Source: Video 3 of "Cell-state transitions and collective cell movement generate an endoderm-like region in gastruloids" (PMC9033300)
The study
The authors grow small three-dimensional aggregates of mouse embryonic stem cells (gastruloids), usually seeded from about 50-60 cells and kept in Activin and FGF, and film and stain them to study how one germ layer, the endoderm, forms. In the standard protocol a 24 h pulse of the Wnt agonist Chiron is given from 48 to 72 h after plating.

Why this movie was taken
It is part of the basic description of live aggregates after the pulse. Green is E-cadherin-GFP, a fusion reporter of the cell-cell adhesion protein E-cadherin; the line used is most likely E-cadherin-GFP/Oct4-mCherry. It is a single-panel epifluorescence time-lapse, stated to cover 72 to 96 h. The caption does not state the Chiron treatment, but the text implies a pulsed aggregate. No clock is printed and the frame interval is not given. Scale bar 100 µm. No structures are labelled in the frames.

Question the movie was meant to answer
How do the level and spatial distribution of the E-cadherin-GFP signal, and the shape of the aggregate, behave over this period?

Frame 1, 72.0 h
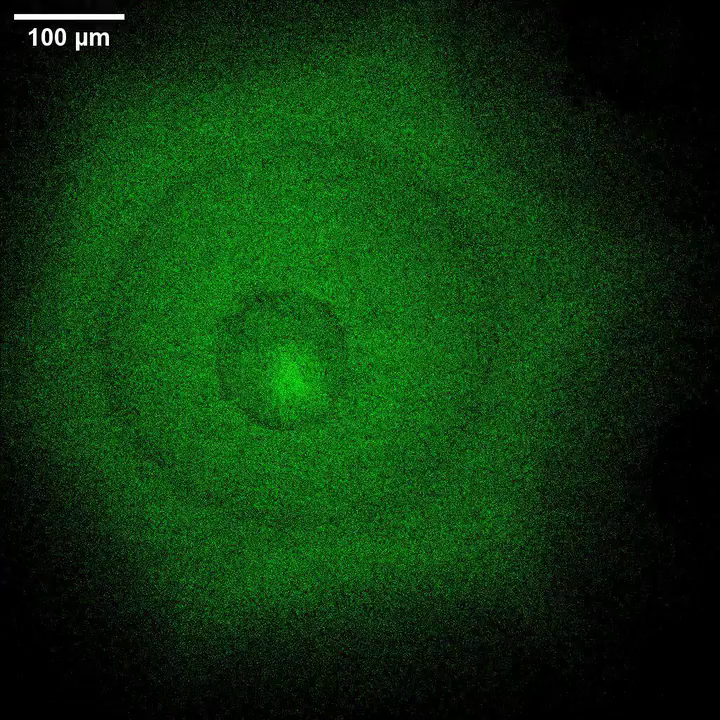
This gastruloid is a ball of mouse embryonic stem cells, roughly 120-130 µm across, apparently just released from a day of Wnt activation. Its cells hold together through E-cadherin, which binds its counterpart on neighbouring cells and connects to actin through β-catenin. Pluripotent cells are known to express E-cadherin throughout. When Wnt and Activin/Nodal signalling push them toward primitive-streak-like fates, many switch on T/Brachyury, and mesoderm-forming cells lower E-cadherin, whereas endoderm largely remains epithelial and keeps it. The movie therefore asks whether adhesion is lost everywhere or kept in certain cells, where those cells end up, and whether the aggregate changes shape along with them.

At 72 h the gastruloid is still compact and nearly round, with no obvious elongation, but E-cadherin-GFP is already uneven: one diffuse patch about 50 µm wide, off-centre, stands out while the rest is dim. This could be a group of cells that has kept more E-cadherin, an early sign of asymmetry. It could also be a thicker or better-focused region, since epifluorescence sums light through depth. Fluorescence from the surrounding medium matches or exceeds the dim part, so low E-cadherin there cannot be read as absent, and individual cell junctions are not resolved.

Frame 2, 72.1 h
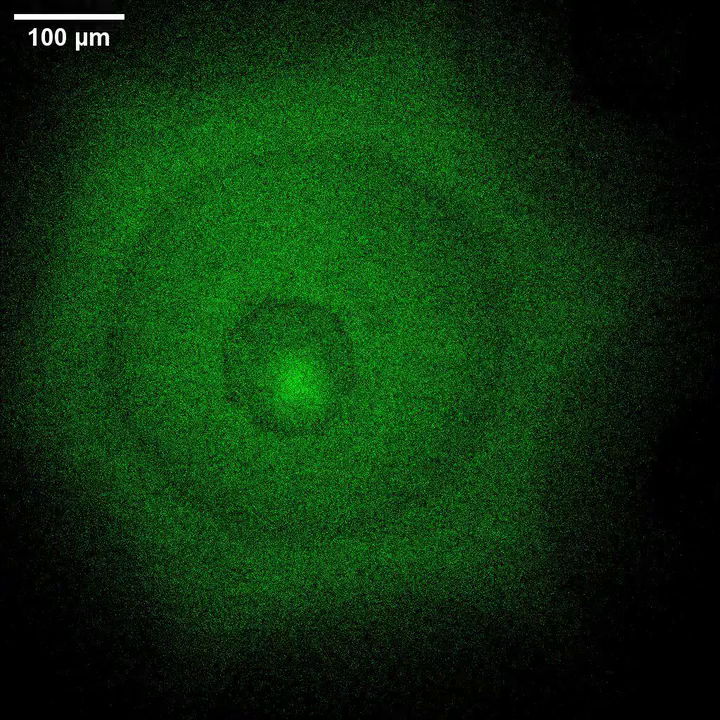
The gastruloid has not measurably changed its E-cadherin pattern or its shape in these few minutes. It stays nearly round and the same size, with the E-cadherin-GFP-rich patch still off-centre on the same side. The whole aggregate has shifted by several micrometres and the patch has moved with it, as expected for a loose ball drifting in its well rather than cells migrating inside it.

Because the patch travels with the aggregate, it belongs to the aggregate and is not a fixed bright spot in the illumination. This modestly favours a real local difference in E-cadherin, although thickness, focus or light bent by the rounded aggregate could also move with it.

The stability fits the biology: in other epithelial cells, E-cadherin can be internalised within minutes, but changing its total amount through transcription and degradation generally takes hours. Any fate-linked loss or retention should therefore show only over a longer interval.

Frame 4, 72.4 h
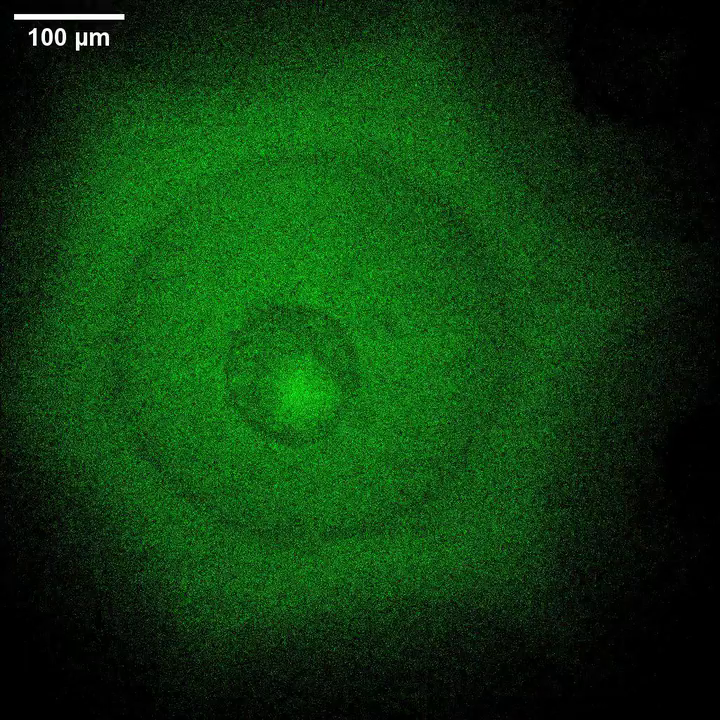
The gastruloid holds its compact, nearly round form through these roughly 20 minutes, with no sign yet of lengthening or of cells leaving the ball. It drifts another several micrometres, and the E-cadherin-GFP-rich patch keeps its off-centre place within it. That persistence makes a stable regional difference somewhat more likely than a passing fluctuation, although a thicker or better-focused region would persist too.

The patch looks slightly broader and brighter, but the surrounding medium has brightened as well, so I would not read this as cells making more E-cadherin or as adhesive cells gathering. A small change in focus or illumination could explain it.

Cells that have begun a Wnt-driven fate change could already be altering their transcription, but nothing here reports that. Existing junctional E-cadherin would probably outlast such a change for a time, keeping the aggregate cohesive while its cells start to differ.

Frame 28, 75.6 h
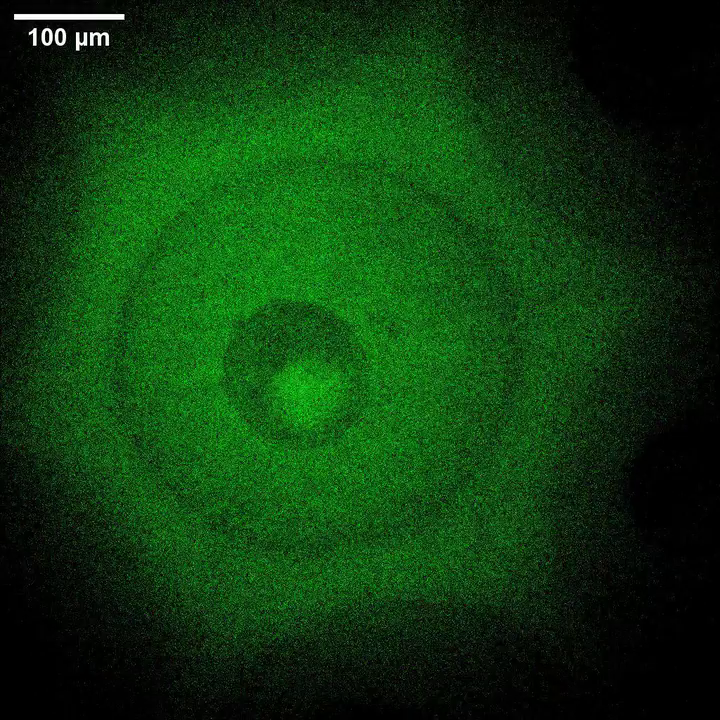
The gastruloid is growing while its E-cadherin signal falls in both of its regions. Its diameter rises gradually from about 120 to 130 µm over three hours, and the outline remains nearly round with no sign of elongation. That is plausible from proliferation alone in fast-dividing mouse stem cells, though divisions are not resolved.

The E-cadherin-GFP-rich domain is not a constant patch. From about 73.3 to 75.0 h it has two bright centres roughly 30 µm apart, which blend into one rounder domain about 60 µm wide by 75.6 h. Two adhesive clusters may be merging, or cells may be rearranging within one, but focus and blur through depth could also separate and rejoin the peaks.

Meanwhile the domain's excess over the medium drops by more than a third, and the rest goes from about 0.8 to 0.66 of the medium. Growth of 5-10% in diameter, and so in displaced fluorescent medium, seems too small to explain that darkening alone, so cells in both regions are probably losing E-cadherin, as cells leaving pluripotency would. The domain also broadens enough to offset its dimming, so its protein may partly be spread over a larger area. The difference between the two regions hardly changes: the asymmetry sits on top of a general decline.

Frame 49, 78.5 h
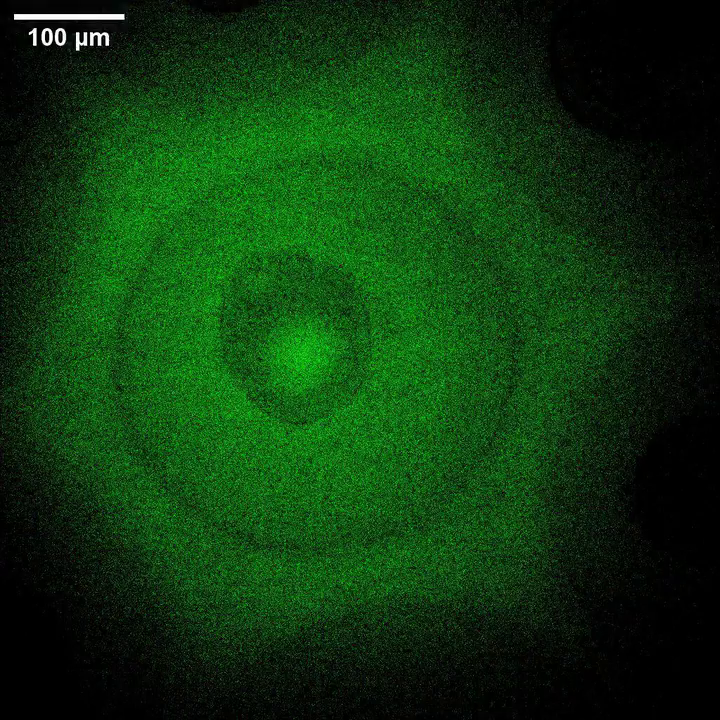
The gastruloid is starting to lose its round symmetry. From about 131 by 135 µm it becomes an ovoid of roughly 137 by 159 µm, and much of the reshaping is on the E-cadherin-GFP-low side. There the outline turns angular from about 76.6 h, with small bumps by 77.9 h. Cells at that pole are probably less tightly held and rearranging or protruding, as expected of mesoderm-like cells with weaker adhesion and lower surface tension. Division adds volume too, and rotation of a slightly oblong aggregate could exaggerate the lengthening.

The E-cadherin-GFP-rich domain stays about 60 µm wide, so the added area is mostly dim, and the dim rim on its nearer side also widens. E-cadherin-low cells may therefore be expanding around a cohesive adhesive core, consistent with differential adhesion, but individual cells cannot be followed. The domain's excess over the medium sinks by another fifth or so until about 77 h and then mostly recovers, so its earlier decline is levelling off. The signal has neither vanished nor evened out, which argues against complete, uniform adhesion loss so far. Whether its cells are future endoderm or still pluripotent remains unknown.

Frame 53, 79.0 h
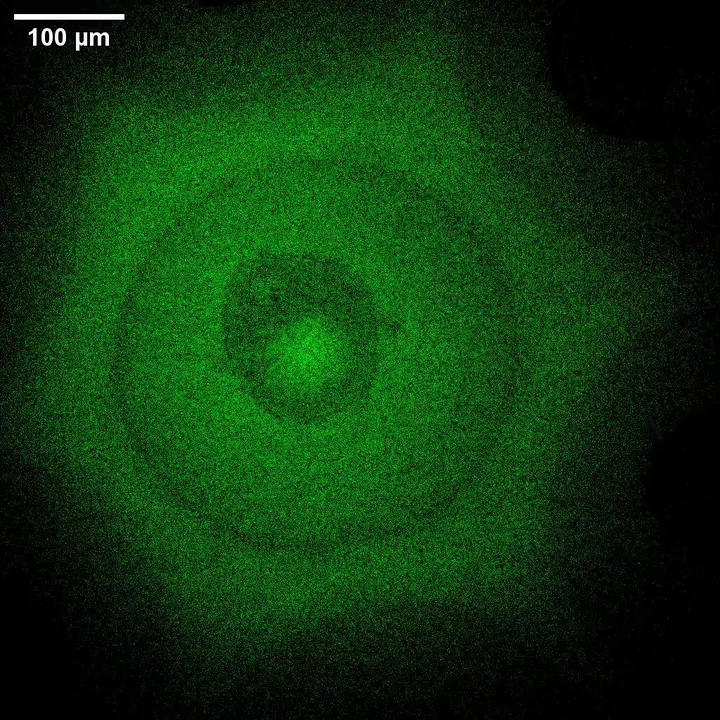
The gastruloid keeps its ovoid shape over this half hour without lengthening further, at roughly 140 by 155 µm, so the departure from roundness persists but is not yet steady axial elongation. Its margin changes little. A small, dim bump shows on one flank at about 78.9 h and is only faint by 79.0 h. A surface cell may be protruding or rounding up there, as weaker adhesion would allow, though debris could look the same.

The apparent projection on the opposite flank is probably not made by the aggregate. A dim particle has rested in the medium at that spot for hours, and the growing, drifting aggregate has now come alongside it. No cell is seen to leave.

The E-cadherin-GFP-rich domain stays about 60 µm wide, in the same off-centre place and surrounded by dim tissue. Its slight changes in brightness follow those of the medium, so they do not show gain or loss of E-cadherin. The adhesive group therefore seems stable, and the E-cadherin-low cells around it stay cohesive.

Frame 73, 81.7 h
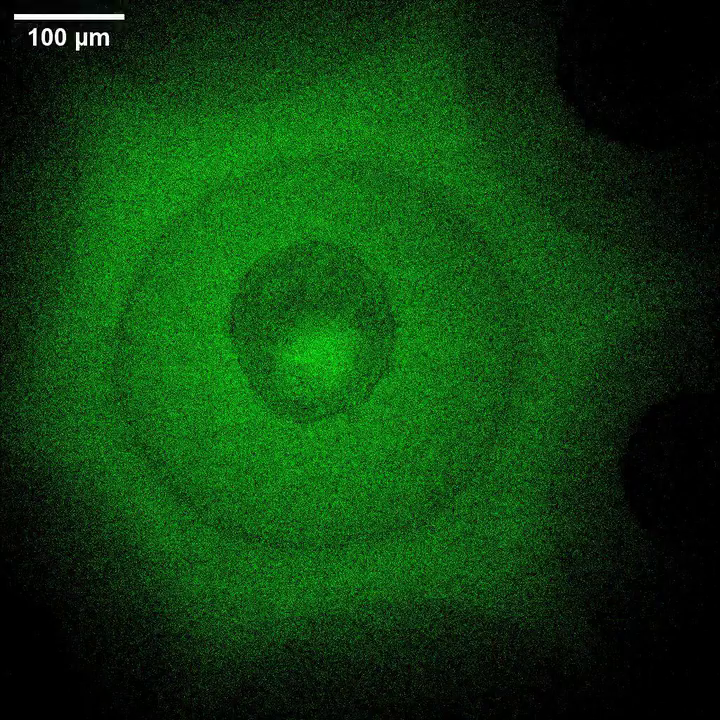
The gastruloid keeps growing and smooths its surface instead of elongating. It now measures about 150 by 165 µm, and its length-to-width ratio is still only about 1.1, so the earlier loss of roundness has not developed into axial extension. The flank that met the particle in the medium is still pointed at 80.0 h, then becomes part of a smooth contour by about 80.8 h, and the angular E-cadherin-low pole rounds up. The point may be the particle pressed against the surface rather than cells bulging. The rounding of the pole suggests that the E-cadherin-low cells remain cohesive enough for surface tension to even out the margin, perhaps through residual E-cadherin or other cadherins, although rotation could also hide a bump.

The E-cadherin-GFP-rich domain changes from roughly round to broader and less regular, about 70 µm across, while the dim cap opposite it stays at about two-thirds of the medium's brightness. Its cells may be multiplying or rearranging as a cohesive group, but a tilt or focus change could alter this outline. The domain remains off-centre and enclosed by dim tissue in this projection, with no uniform loss of E-cadherin.

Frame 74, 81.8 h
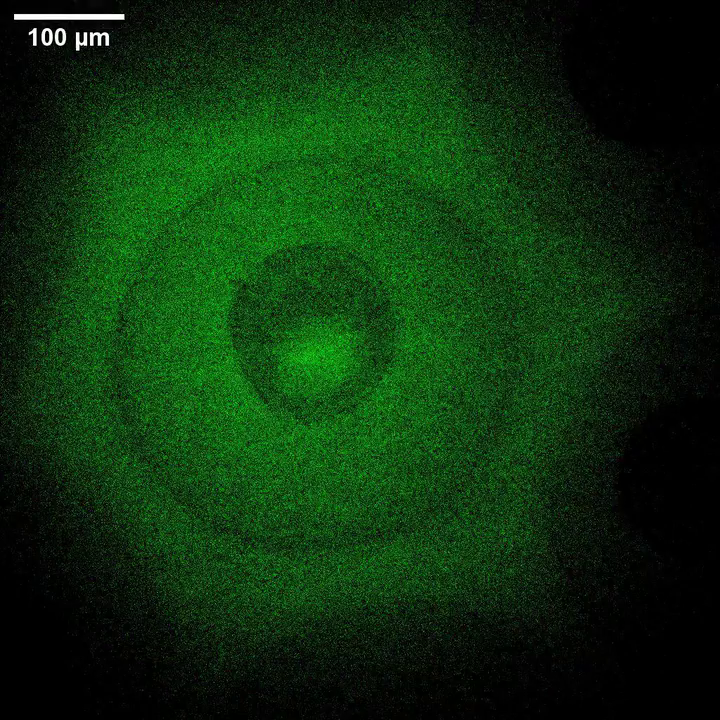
The gastruloid has not measurably changed its size or shape over these few minutes. It remains a smooth ovoid of about 150 by 165 µm, so its cells are still cohesive, with no new elongation. The E-cadherin-GFP signal is dimmer, but the medium has dimmed with it. A shared drop this fast points to illumination or focus rather than cells degrading or internalising E-cadherin.

The E-cadherin-GFP-rich domain keeps its off-centre position, and its border with the dim cap looks somewhat crisper. Cells with different adhesion could form such a boundary by sorting, but that would probably take longer than this interval, so a focus change is the likelier reason for the sharper edge. The contrast between domain and cap survives the overall dimming, which supports a persistent regional difference. It still does not separate retained E-cadherin on one side from loss on the other.

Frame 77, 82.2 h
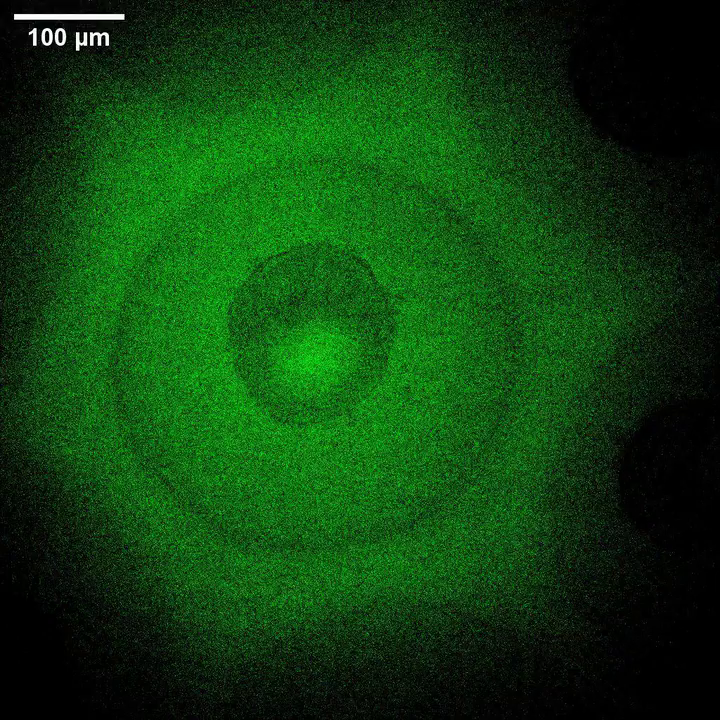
The gastruloid holds its size and regional organisation over these 20-odd minutes, still an ovoid of roughly 150 by 165 µm with no further elongation. Its E-cadherin-GFP-rich domain stays off-centre under the dim cap. The domain looks brighter and rounder by 82.2 h, but the medium brightens with it, so this is not evidence that cells are making E-cadherin or gathering it at junctions. The dim rim beside the domain also pales and the domain's edge softens again, which supports focus rather than cell sorting as the reason it looked crisper at 81.8 h.

I called the surface smooth at 81.8 h, but a tiny nub was present on one flank; it is no longer distinct by 82.1 h, and a faint irregularity lies on the opposite flank at 82.2 h. Surface cells may be protruding or rounding up briefly, though debris or slight rotation would look alike. The bulk stays cohesive, so any fate-linked change in adhesion is slower than this interval.

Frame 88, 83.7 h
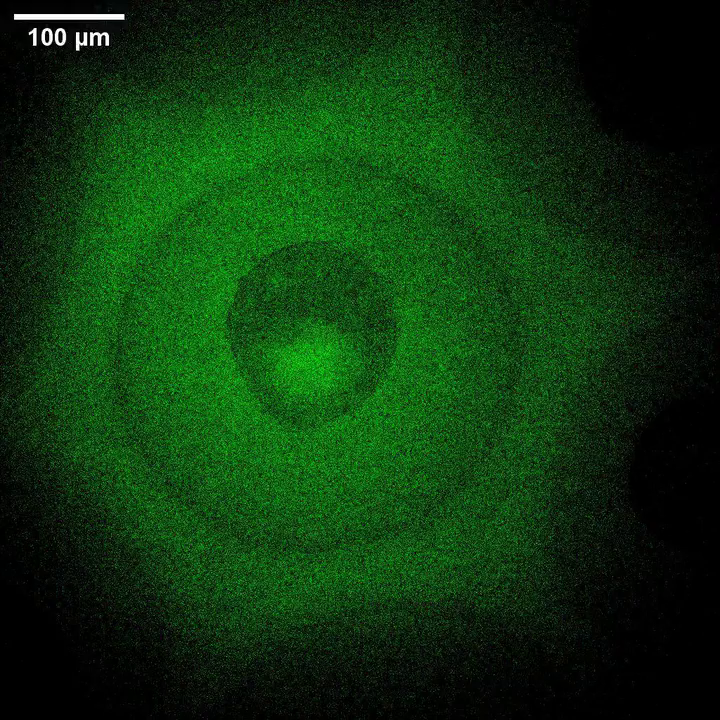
The gastruloid is beginning to differ in shape from end to end as well as in E-cadherin. It grows only slightly, to about 155 by 170 µm, but its outline becomes more egg-shaped. The pole nearer the E-cadherin-GFP-rich domain looks angular at 83.1 h and is a rounded taper by 83.7 h, while the dim cap stays broad. The faint flank irregularity is gone, so the surface remains cohesive.

The domain's centre now lies perhaps 10 µm nearer the narrow pole, though a dim rim still encloses it in projection. Its cells may be shifting outward together, or cap cells may be multiplying behind them; a small tilt would look similar.

The cap looks darker from 83.5 h, but the medium has dimmed too. The cap is at about 0.6 of the medium, as it was at 81.8 h under similarly dim light, so this is no evidence that its cells are losing E-cadherin in this interval. The domain likewise keeps its excess over the medium. Both populations therefore seem to be holding their E-cadherin levels while the outline changes, and neither one's fate is identified.

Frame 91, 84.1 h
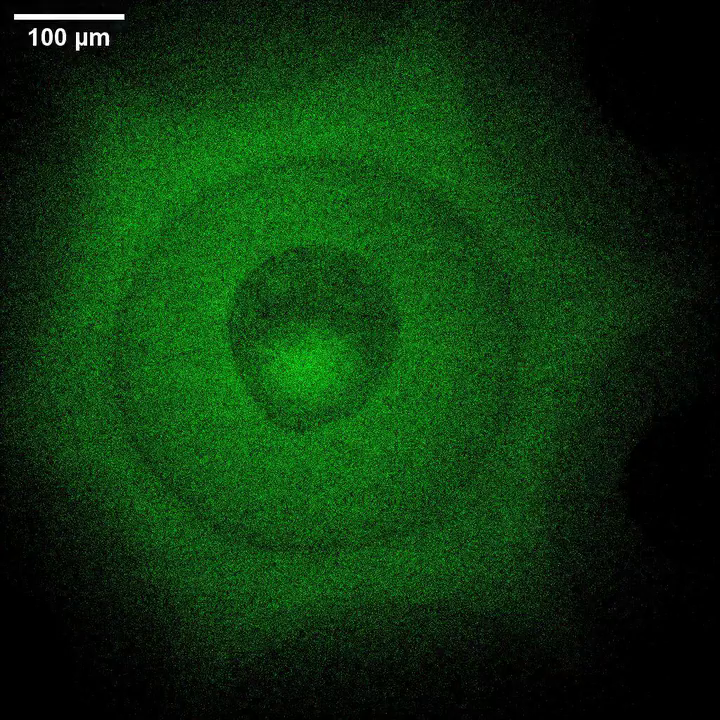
The gastruloid holds its egg shape and size over these 20-odd minutes, at about 155 by 170 µm, so growth and elongation are too slow to register. Its narrow pole becomes slightly more pointed and off-axis, with one flank beside it straighter from 83.9 h. Cells there may be rearranging locally, but the shift is only a few micrometres and a slight roll of the aggregate would look the same.

The E-cadherin-GFP-rich domain stays near that pole, still enclosed by a dim rim. By 84.1 h it looks broader, with a flatter border against the cap. That could be adhesive cells spreading along a shared boundary, though focus has altered this edge before. The domain dims and recovers together with the medium, so its cells show no net gain or loss of E-cadherin. The cap also brightens as the medium recovers and returns to just under 0.6 of it, so its cells show no clear net loss either over this interval.

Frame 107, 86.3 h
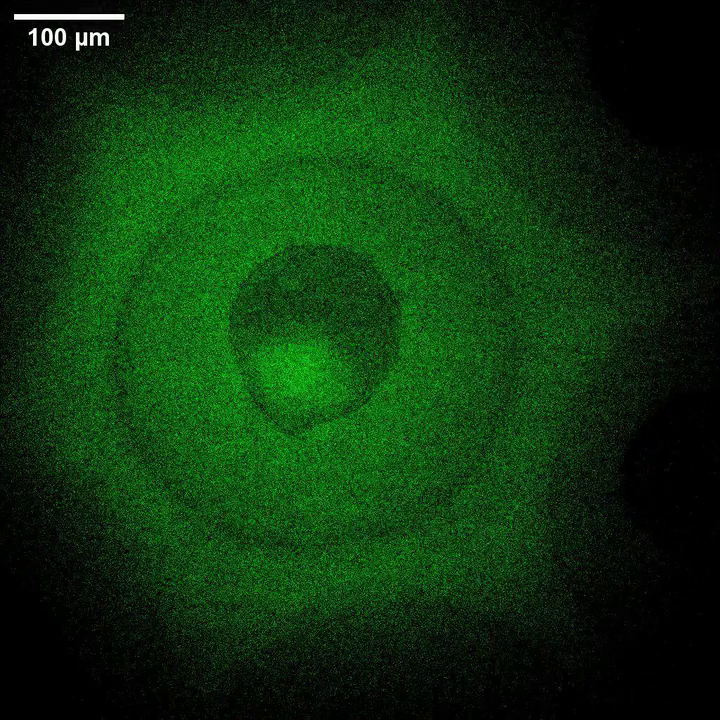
The gastruloid is sharpening its narrow pole, while its E-cadherin-GFP-rich domain comes to lie closer to one flank. Its width barely changes, at about 155 µm, but its length creeps from roughly 170 to 177 µm. The taper becomes a small point by about 85.2 h and persists, with a slightly indented flank beside it by 86.3 h. Cells there are probably rearranging or bulging locally, since whole-body growth would widen the aggregate too.

From about 85.6 h the domain sits off the long axis, and the dim rim on its nearer flank thins, while dim tissue widens on the other side. The adhesive cells may be moving outward as a group, or E-cadherin-low cells may be expanding around them; a slow roll of the aggregate could also do this. The pointed tip itself is not E-cadherin-rich, so the domain is not simply pushing out as a bud.

A faint spot in the cap, visible in several frames from 84.8 h, may be a few cells retaining E-cadherin, or autofluorescent dying cells.

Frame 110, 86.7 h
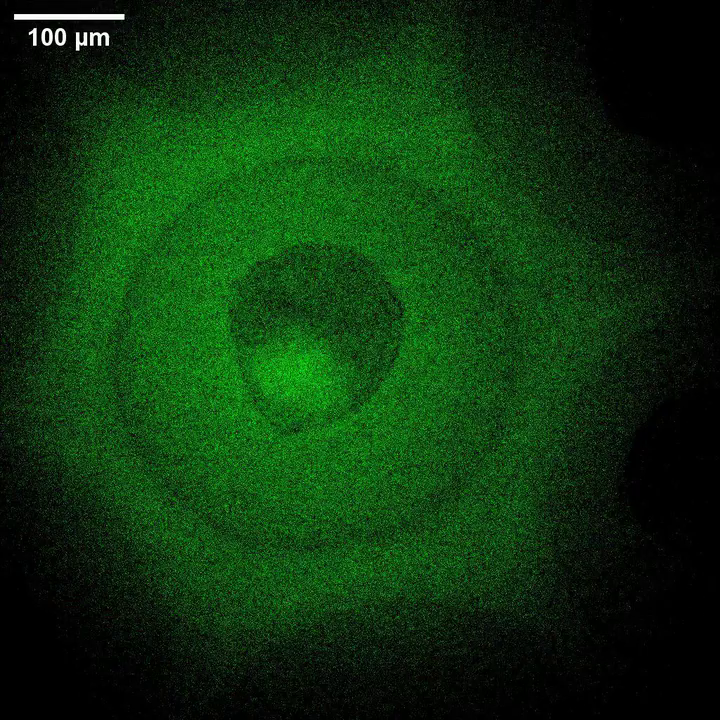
The gastruloid reshapes its margin slightly over these 20-odd minutes without elongating, staying about 175 µm long and perhaps a few micrometres wider, near 160 µm. The narrow pole stays tapered, but its small point blunts by 86.7 h. Meanwhile a shoulder of the E-cadherin-low cap becomes angular from 86.6 h, and the opposite shoulder flattens. Cap cells are probably shifting or bulging locally, and surface tension may be pulling the point back in, as with earlier bumps. A slight roll of the aggregate could alter several parts of the outline together. The pole's sharpening at 86.3 h therefore looks less like steady outgrowth.

The E-cadherin-GFP-rich domain keeps its size and place near one flank, still edged by dim tissue. Its border with the cap looks rounder and less flat, which could reflect rearrangement or tilt. It dims and recovers with the medium, so there is no sign of E-cadherin gain or loss. The faint cap spot is no longer distinct, which weakens the idea of a stable second E-cadherin-retaining group.

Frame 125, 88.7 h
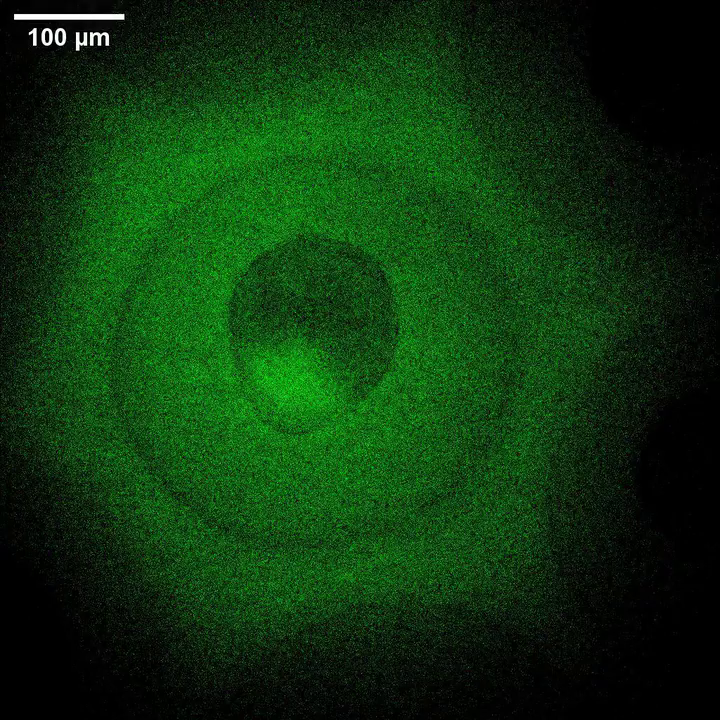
The gastruloid is now lengthening while it narrows, so it is reshaping rather than just growing. It goes from about 158 by 173 µm to roughly 152 by 181 µm, raising its length-to-width ratio from about 1.1 to 1.2, with most of the narrowing after 87.6 h. The estimated volume barely changes, which fits cells rearranging along an emerging axis, perhaps by intercalation, although a roll could expose a longer profile.

The cap's angular shoulders round off, consistent with surface tension acting on cohesive cells. The E-cadherin-GFP-rich domain broadens obliquely and sits nearer the narrow pole, where its dim rim has thinned to a faint line. Its border with the cap becomes straighter and slanted. The adhesive cells may be moving together toward that pole or being displaced by cap cells, but tilt remains possible. The domain stays bright relative to the cap, so its E-cadherin is kept. A faint cap spot recurs at 88.0–88.4 h, then fades, so a few retaining cells there remain uncertain.

